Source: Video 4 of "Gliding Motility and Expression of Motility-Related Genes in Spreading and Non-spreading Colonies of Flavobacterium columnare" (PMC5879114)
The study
The authors compare three colony types (rhizoid, rough and soft) of the fish pathogen F. columnare, strain B067, at low and high nutrient levels, by imaging cells and colonies and measuring expression of genes linked to gliding motility and secretion.

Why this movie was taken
It belongs to a set filming the colony edge of each type at two nutrient levels. Here it is the rhizoid (Rz) type with 2xN Shieh agar (peptone and yeast extract doubled). Overnight culture was pipetted between the chamber bottom and an agar layer, grown overnight at room temperature, then imaged on a laser scanning confocal microscope (488 nm laser, 60x water objective). Single greyscale panel; no fluorescent marker is described. Playback is sped up 4 times; the frame interval is not given. Scale bar 10 µm.

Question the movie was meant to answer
How are the cells at the colony edge arranged at this nutrient level, and do they, or the edge itself, move?

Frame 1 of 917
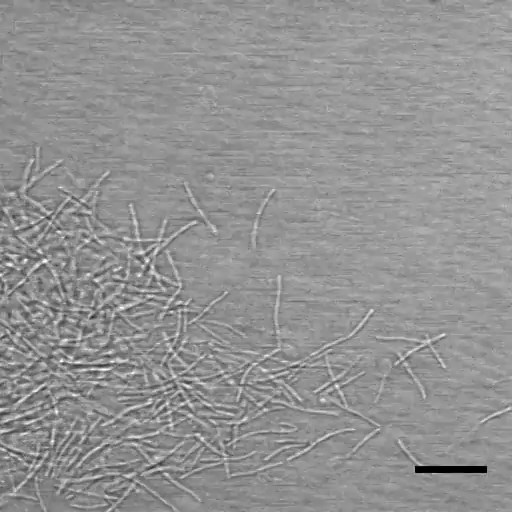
The rhizoid colony of *Flavobacterium columnare* lies as a thin film of long, slender rods squeezed between agar and the chamber bottom. These cells have no flagella. From work on the relative *F. johnsoniae*, gliding is thought to run on Gld motor proteins, powered by the proton gradient, that carry adhesins such as SprB along the cell surface (PMC8986121). The type IX secretion system exports those adhesins; when they grip the substrate, the cell body slides along its long axis. The experiment asks whether doubled peptone and yeast extract leave this machinery engaged at the colony edge, and whether any gliding carries the edge outward.

At the start, the edge is ragged and loose. Inside, rods cross at many angles in a dense mesh, probably overlapping in more than one layer. Toward the lower margin, some lie side by side in small aligned groups, and strings of cells project outward. Several rods, mostly 6–10 µm long, sit alone or in small crossing clusters ahead of the mass, on otherwise almost empty surface. They could have glided out, or been left there when the culture was pipetted in and then grown. Some are gently curved, either because a pliable body is held bent or because the wall grew that way. One frame cannot show which, or whether any cell is moving.

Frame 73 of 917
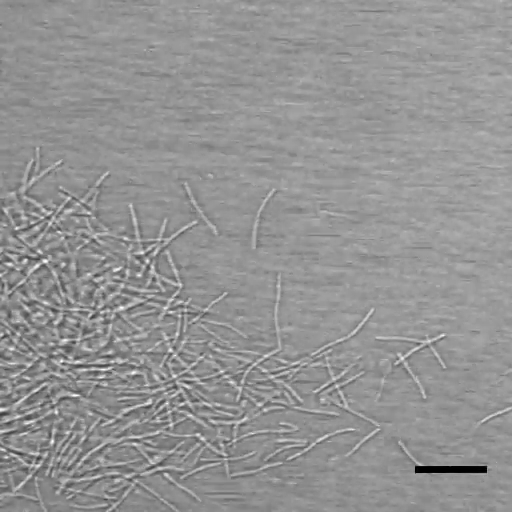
The edge cells are holding their places, so gliding isn't carrying this margin outward over the interval. The solitary curved rods and the crossed cluster ahead of the colony keep their positions, angles and bends, and the outer rods of the mesh still cross at the same points. The free tips of the upright rod and the long oblique chain also stay put, the upright rod's to within about 0.15 µm, so neither gliding nor elongation is visible.

Stillness doesn't tell us the motor is absent. Adhesins may be holding cells without productive propulsion, the machinery may be weakly expressed or idle in rich medium, or the agar may be pinning the rods. The frames can't separate these.

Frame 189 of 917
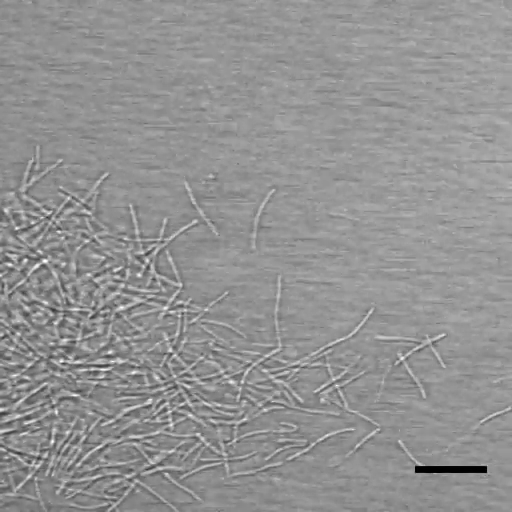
The edge cells are still not gliding. The free tips of the upright rod and the oblique chain stay where they were, the two isolated rods ahead of the mass keep their curves, angles and spacing, and the crossed cluster keeps its contacts. Fainter rods seem to fade in and out only because the speckled background covers them, which isn't evidence of movement.

The isolated rods matter most: with no neighbours jamming them, crowding can't explain their stillness. An idle motor, firm adhesion or pressure from the agar remains possible. If the file plays at 25–30 frames per second, the fourfold speed-up makes this interval roughly 15–20 seconds. *F. johnsoniae* glides at about 2 µm per second on glass (PMC12239597), so comparable sustained gliding would have been obvious here, whereas growth would hardly register. Slower or intermittent movement remains possible.

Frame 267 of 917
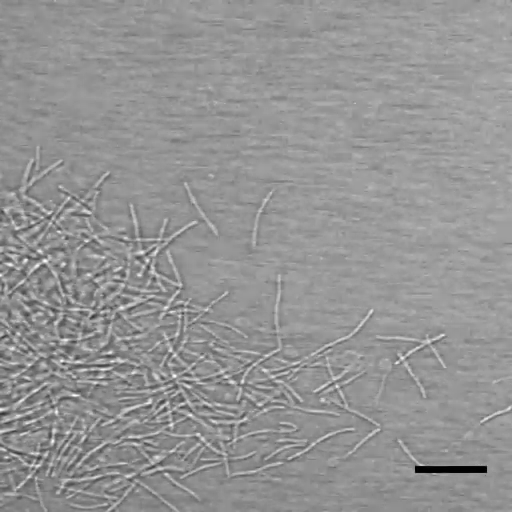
The edge cells remain parked, and the isolated rods suggest that they are being held as well as not being driven. Neither isolated rod slides, pivots about one end or wobbles: each holds its place to within a few hundredths of a micrometre, and keeps its bend. A rod loose in liquid should jiggle visibly through Brownian motion, and one tethered at a single pole should swing. An idle motor alone therefore wouldn't explain this: adhesion along the body, pressure from the agar or both probably fix the cells in place. The outer mesh and crossed cluster also keep their contacts, with no cell leaving or joining.

If playback is 25–30 frames per second, the movie has now covered about 35–43 seconds, still too little for growth to move the edge noticeably.

A pale rounded body about 1.5 µm across sits at the end of a thin, faint rod beside the crossed cluster, and both stay put. In electron micrographs, rhizoid and rough colonies of this strain grown under agar carry membrane vesicles, a few of them about 1.5 µm across (PMC4094633), so it could be a vesicle, or a rounded or partly emptied cell. Nothing shows it forming.

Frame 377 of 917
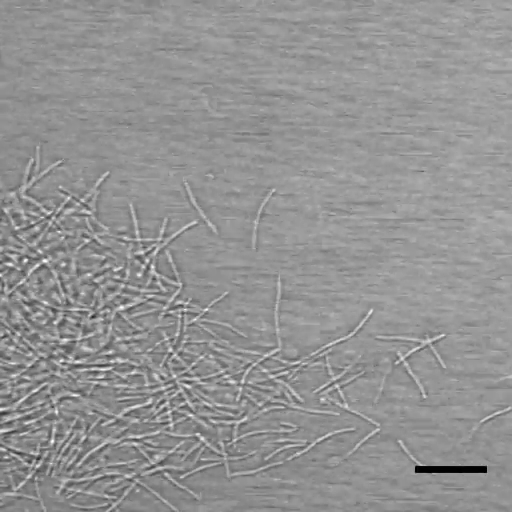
The edge cells are still held in place, and the colony has neither advanced nor rearranged. The two isolated rods keep their positions and bends to well under a tenth of a micrometre. The projecting chain, the crossed cluster and the outer mesh keep their contacts.

A faint rod about 5 µm long lies in the open ground beyond the curved isolated rod. Both its ends stay fixed, whereas a glider would appear at successive positions. It seems to come and go only because background speckle hides so weak an outline, so it is a stationary cell of low contrast, perhaps thin, partly emptied or out of focus. A pale, ragged patch touches its near end. The rounded body by the crossed cluster also stays where it was.

At 25–30 frames per second, about 50–60 seconds have now passed. That makes a brief pause shared by every exposed cell less likely and favours sustained immobility at this edge, though not its cause: rich medium, firm adhesion and agar confinement all remain possible.

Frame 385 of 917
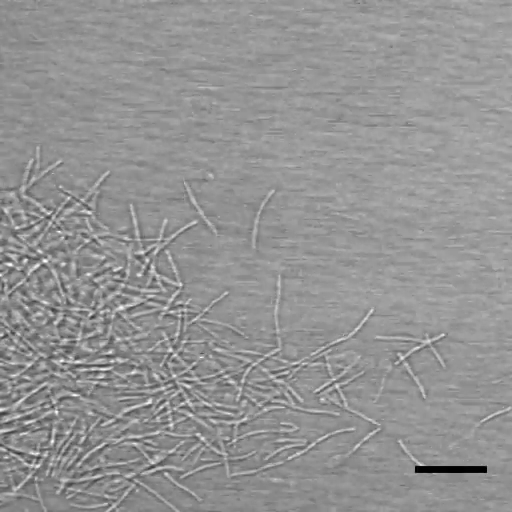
The edge cells did not visibly move, and the colony stayed where it was. Both isolated rods keep their positions and bends, and the upright rod, projecting chain and crossed cluster keep their contacts. At 25-30 frames per second this step covers only about a second. Gliding at *F. johnsoniae* speeds would still have carried a rod 1-2 µm, but so short a step adds little to the case for sustained immobility.

The faint rod beyond the curved isolated rod keeps its place and angle, as a stationary cell should. A small round body about 0.5 µm across, of unknown identity, sits by the other isolated rod and also stays put. Its size would suit a membrane vesicle, but this contrast can't separate a vesicle from debris. Its stillness would fit confinement under the agar, though it could simply be stuck to the surface.

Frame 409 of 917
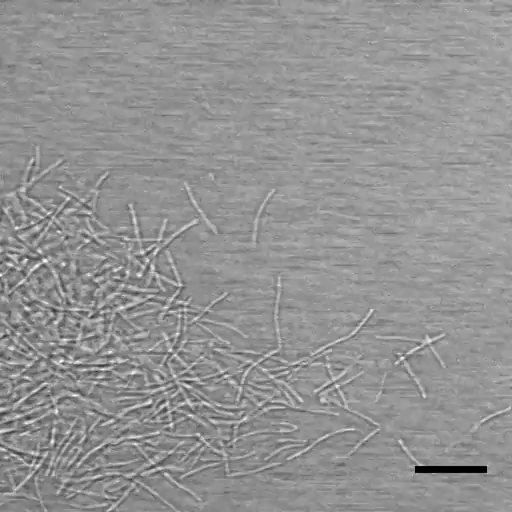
The edge cells are still held in place. At 25-30 frames per second this step lasts about 3-4 seconds, long enough for a cell gliding at *F. johnsoniae* speeds to travel roughly 3-8 µm, up to about a body length. Yet both isolated rods keep their positions and bends, and the upright rod, projecting chain and crossed cluster keep their contacts. No cell leaves the mesh, so the margin neither advances nor rearranges.

The faint rod beyond the curved isolated rod is a real cell, about 5 µm long, lying on the same line with both ends fixed. Its visible end seems to vary only where speckle breaks a weak outline, so there is no sign of back-and-forth gliding. It may be a thinner, poorly focused or partly emptied cell; this contrast can't tell which.

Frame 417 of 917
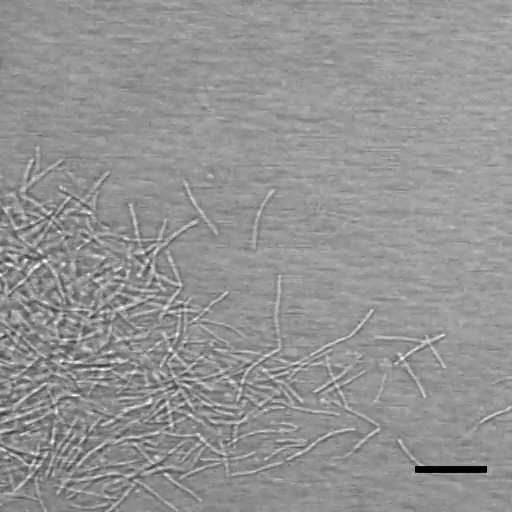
The edge cells are still held in place over a step of only about 1-1.3 seconds at 25-30 frames per second, so this adds little to the evidence that they are immobile. The mesh, projecting chain and crossed cluster keep their contacts.

The curved isolated rod keeps both ends and its bend. Its lower tip may look slightly further out in a single noisy view, but gliding would have carried both ends together, growth could not add length in a second, and its average position does not change.

The faint rod beyond it stays on its line, hard to see against the speckle but neither gliding away nor losing contents. The pale rounded body at the end of the thin rod by the crossed cluster is also still there. A rounded or emptied cell, a vesicle or debris would all look like this, so its identity remains unclear.

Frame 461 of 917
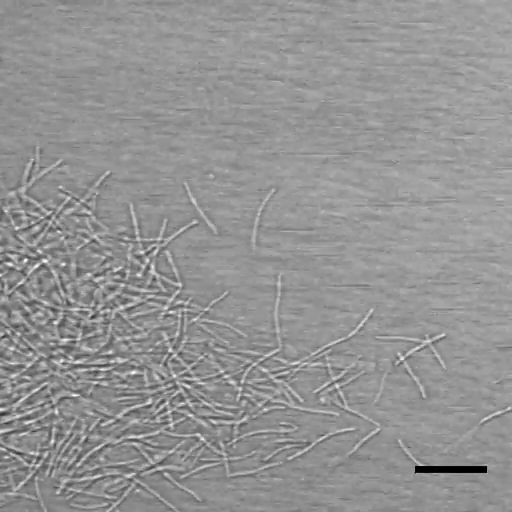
The edge cells stay fixed through roughly 6-7 seconds at 25-30 frames per second, long enough for steady gliding at *F. johnsoniae* speeds to carry a rod about a body length or more. Instead, both isolated rods hold their positions and bends, and the upright rod, projecting chain and crossed cluster keep their contacts. Taken together, these cells point to sustained immobility across the exposed edge, still without separating an idle motor from adhesion or agar pressure.

The faint rod beyond the curved isolated one keeps both ends in place; its apparent shortening and lengthening is background speckle over a weak outline.

At the far side, a pale, irregular body several micrometres long continues from the inner end of a rod. It holds its place and strength through the interval, so it was not added by growth. It is probably a low-contrast or partly emptied cell lying end to end with its neighbour. The rounded body beside the crossed cluster also persists, its identity unresolved.

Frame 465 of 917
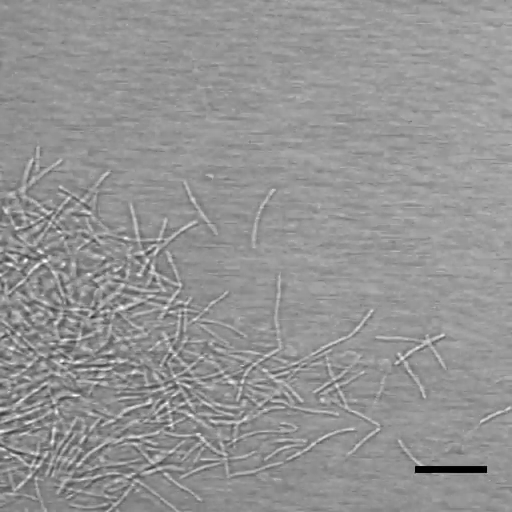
The edge cells did not visibly move. This step covers only about half a second to 0.65 seconds at 25-30 frames per second, in which a cell gliding at *F. johnsoniae* speeds would travel roughly 0.5-1.3 µm. Both isolated rods, the projecting chain and the crossed cluster stay in place, but so short a step says nothing about slower gliding.

The faint rod beyond the curved isolated one and the pale extension at the far side look different from one view to the next only because speckle is nearly as strong as they are. Neither travels, lengthens or loses contents.

The small round body by the other isolated rod stays where it was. Any apparent shift or flattening is within the noise of a single view, so it shows no free jiggling and is probably held, by the surface or under the agar.

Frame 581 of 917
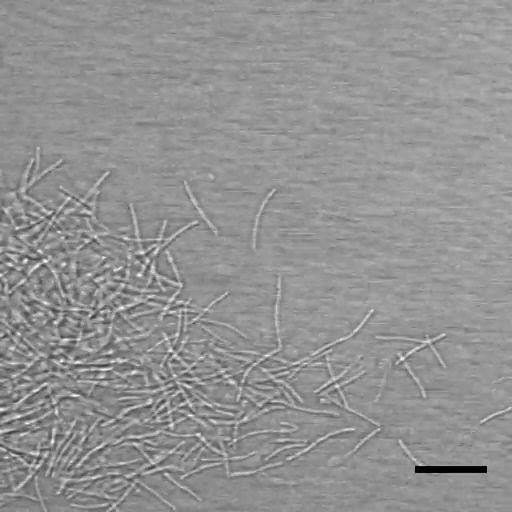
The edge cells remain fixed through about 15-19 seconds at 25-30 frames per second, the longest step since early in the movie. Steady gliding at *F. johnsoniae* speeds would have carried a rod 15 µm or more, yet both isolated rods keep their positions and bends, and the mesh margin, projecting chain and crossed cluster keep their contacts. With about 77-93 seconds now covered, a shared pause is harder to defend, though very slow or rare movement isn't excluded.

Deep in the mesh, one spot about a micrometre across darkens early in this interval and stays that way while the rods around it hold still. A buried cell or vesicle may have shifted or tilted slightly, but the overlap is too dense to say which, and one spot is not a rearrangement of the colony.

The faint rod beyond the curved isolated one keeps both ends in place. A short, faint line at the far side is another stationary low-contrast object, perhaps a cell, that did not glide in.

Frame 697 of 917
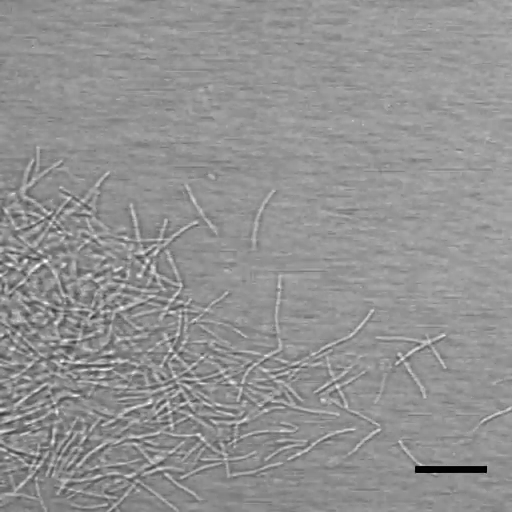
The edge cells stay fixed for another 15-19 seconds at 25-30 frames per second, taking the total to about 93-112 seconds. Both isolated rods hold their ground, the mesh and crossed cluster keep their contacts, and no cell leaves the margin, so the colony neither spreads nor rearranges. The small spot deep in the mesh stays darkened, with its neighbours still in place.

No rod has changed its bend. The curved isolated rod could be an elastic cell held bent by adhesion along its length or by the agar, or its wall could simply have grown curved. Only a curve that changed or sprang straight would show flexing.

The faint rod beyond it stays in place. At the far side, the pale body continuing from the rod's inner end is still there and no longer than before, as expected of a low-contrast or partly emptied neighbour rather than growth or gliding.

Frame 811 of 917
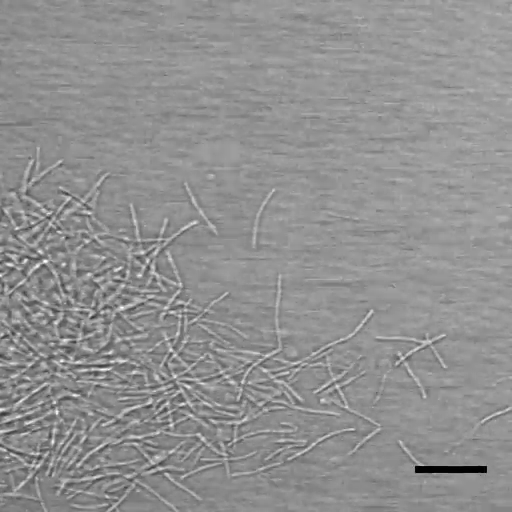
The exposed edge cells stay fixed for another 15-18 seconds at 25-30 frames per second, bringing the total to about 108-130 seconds. Both isolated rods keep their positions and curves, and the projecting chain and crossed cluster keep their contacts, so no cell is gliding out and the margin is not advancing.

Inside the mesh, however, two small places begin to change. One lies beneath a group of parallel rods, where a dark patch opens and strengthens; the other is a micrometre-wide spot a few micrometres away. The rods around them hold still. A buried cell or vesicle shifting slightly would fit, but so would a change in overlap or focus.

Stationary bodies don't tell us that the surface machinery has stopped. In *F. johnsoniae*, labelled SprB can be followed moving along the cell surface (PMC9870892); without such a label here, adhesins could be circulating on pinned cells unseen. Growth is equally hidden: even if these rods double in a few hours, each would lengthen by only about 0.1 µm over the whole movie. The faint rod ahead of the colony and the pale body at the far side stay in place.

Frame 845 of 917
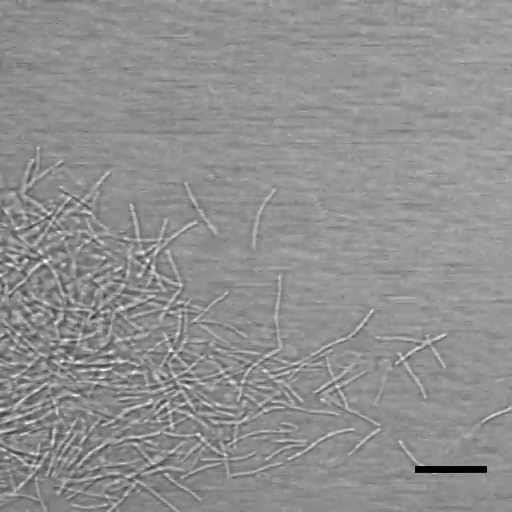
The exposed edge cells did not visibly move over roughly 4.5-5.5 seconds at 25-30 frames per second, enough for steady gliding at *F. johnsoniae* speeds to carry a rod about 5-10 µm. Both isolated rods, the upright rod, the rods at the upper margin, the projecting chain and the crossed cluster keep their positions and contacts. The loose strings and crossings at this margin were therefore laid down before filming, by earlier gliding, by growth or when the culture was pipetted in; this movie can't say which.

Deep in the mesh, the dark patch beneath the parallel rods starts to creep along their length, by a few tenths of a micrometre. A second spot has changed nearly 2 µm from the other altered place. Movement along the rods' axis would suit a buried cell sliding slowly, but no cell outline can be followed there, so this remains a guess.

The faint rod beyond the curved isolated one and the far-side body stay in place.

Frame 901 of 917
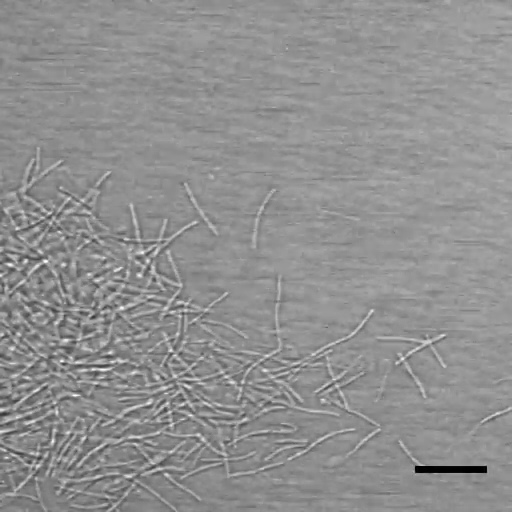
The exposed edge cells stay fixed for another 7.5-9 seconds at 25-30 frames per second, bringing the total to about 2-2.4 minutes. Both isolated rods, the upright rod and the crossed cluster keep their positions, ends and contacts, and the faint rod ahead of them stays on its line. Inside the mesh, the dark patch beneath the parallel rods has lengthened to about 2 µm, creeping inward by roughly half a micrometre or a little more. That could be one buried cell sliding far more slowly than free gliding, or a change in overlap; it does nothing to the margin.

At this nutrient level, then, the rhizoid edge is a loose mesh with separate single cells and no visible gliding among the cells that can be followed. Rhizoid colonies are generally the spreading type, so this would fit rich medium suppressing productive gliding. In the companion low-nutrient movie, some rods do slide within aligned bundles, at roughly 0.1 µm per second, but the lone rods there are also still. Rich medium is therefore not needed to hold lone cells; their adhesion or agar pressure may do so at both levels.

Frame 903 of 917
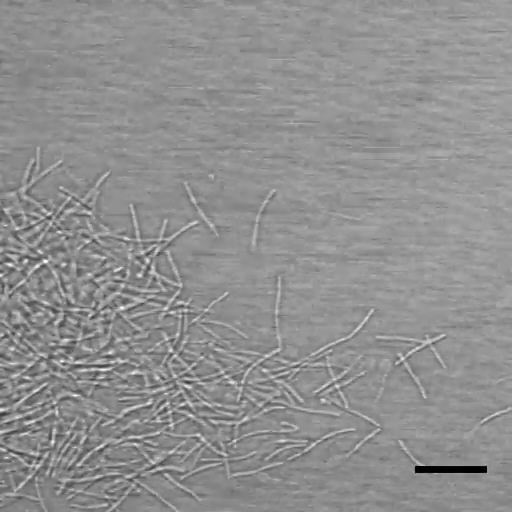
The edge cells did not visibly move, but this step covers only about a quarter to a third of a second at 25-30 frames per second. A cell gliding at *F. johnsoniae* speeds would travel roughly 0.3-0.6 µm, so the interval adds almost nothing to the case for sustained immobility. Both isolated rods, the upright rod, the projecting chain and the crossed cluster keep their positions and contacts.

The faint rod beyond the curved isolated one looks shorter at its near end here, but a gliding rod would carry both ends along, and no rod could shorten by a micrometre so quickly through growth processes. Speckle has covered part of a stationary, weakly contrasted cell.

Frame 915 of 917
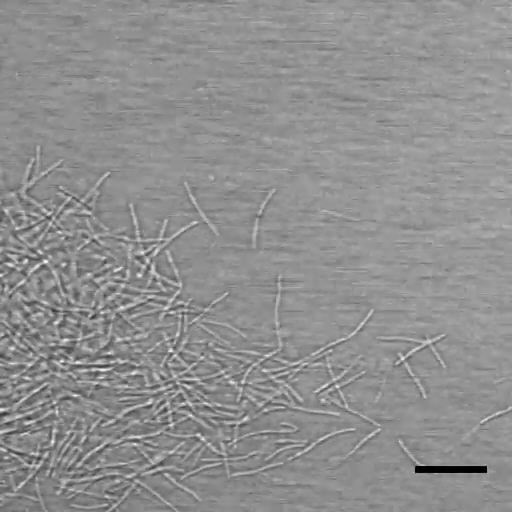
The edge cells are still held in place over about 1.6-1.9 seconds at 25-30 frames per second, long enough for a cell gliding at *F. johnsoniae* speeds to travel roughly 1.6-3.8 µm. Both isolated rods, the upright rod, the projecting chain and the crossed cluster keep their positions and contacts, so the movie nears its end with no visible gliding at the margin and no advance. Deep in the mesh, the darkened patch beneath the parallel rods remains.

The faint rod beyond the curved isolated one keeps its place; its outline is merely easier to pick out from the speckle here.

The curved rod now shows a dark notch near its middle, where a dividing cell would form a septum. It was absent a fraction of a second earlier, whereas constriction takes minutes, so I wouldn't read it as division. It is most likely a momentary scan fault.

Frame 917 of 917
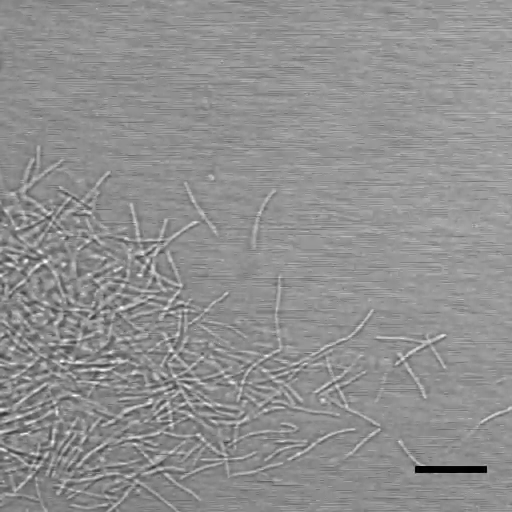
The edge cells did not visibly move, but this last step covers only about a quarter to a third of a second at 25-30 frames per second, so it barely tests for gliding. The isolated rods, projecting chain and crossed cluster keep their positions and contacts. The curved rod is continuous again where it showed a dark notch, which rules out a septum: a division constriction would not vanish this fast. The faint rod beyond it is hidden in this view by stronger background streaks; nothing shows lysis or travel.

The movie therefore ends after roughly 2-2.5 minutes with no cell seen gliding at the margin and no advance. The only lasting changes are a few spots of about 1-2 µm deep in the mesh, one of them creeping about 1 µm along its neighbours, which may be a buried cell shifting slowly. The single cells ahead may have glided out before filming or been deposited there. Whether rich medium, adhesion or agar pressure keeps them still remains open.

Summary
*Flavobacterium columnare* has no flagella. In its relative *F. johnsoniae*, a proton-driven Gld motor carries adhesins such as SprB, exported by the type IX secretion system, along the surface, and their grip on a substrate slides the cell lengthwise. Here the rhizoid edge cells lie between agar and the chamber bottom as long rods, mostly 6–10 µm, in a loose, crossing mesh with small aligned groups, projecting chains and a few separate cells ahead.

From frame 1 to frame 917, roughly 2–2.5 minutes if playback is 25–30 frames per second, no cell visibly glided at the margin, left or joined the mesh, and the margin did not advance. Isolated and crossed cells held their positions to within a few hundredths of a micrometre and kept their bends. Faint rods and pale rounded bodies stayed in place throughout; their apparent fading is background speckle. The only lasting changes were a few spots 1–2 µm across deep in the mesh: one from about frame 470, and two places from about frames 705–750, where one dark patch crept about 1 µm along neighbouring rods by the end (about 0.05 µm per second). Gliding at the 2 µm per second of *F. johnsoniae* on glass (PMC12239597) would have been obvious; growth would not.

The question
The edge cells form a ragged, loosely crossing mesh, with local side-by-side alignment, end-to-end chains and single cells beyond it. Neither the margin nor the cells that can be followed individually moved. The movie answers this clearly for this field and these few minutes: frame 1 shows the arrangement, and frames 377, 465, 845 and 917 show the same isolated rods, projecting chain and crossed cluster in place. Slow shifts of buried cells are possible, and spread over hours remains untested. In the companion low-nutrient colony movie, some rods slid inside aligned bundles at roughly 0.1 µm per second on the same playback assumption, while its lone rods also stayed put; in the companion motility movie at this same rich level, some rods slid by a couple of micrometres. Rich medium therefore does not abolish movement in every rhizoid cell, and lone cells are held at both levels. Why this edge is still is not settled: adhesion, agar pressure, crowding and motor activity cannot be separated from single fields.

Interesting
1. Isolated rods neither slide nor noticeably jiggle or pivot. They are probably fixed along much of their length, by adhesins or agar (fairly sure of the fixation, not its cause). Adding liquid beneath the agar, comparing adhesin mutants and tracking labelled SprB could separate pinning from a stopped motor.

2. Late in the movie a dark patch beneath parallel rods deep in the mesh creeps along their length. It could be a buried cell sliding far more slowly than free gliding, or a change in overlap or focus (low confidence). Sparsely labelled cells in the mesh, filmed for longer, would show whether whole rods move.

3. Several pale rods carry rounded or swollen ends: the thin rod below the crossed cluster with a body about 1.5 µm across, a cell at the lower margin, and the faint lone rod with a ragged patch at its near end. They persist throughout and might be partly emptied or stressed cells, or cells with large vesicles such as those reported in this strain (PMC4094633) (low confidence). Focal stacks with live/dead and membrane stains would test this.

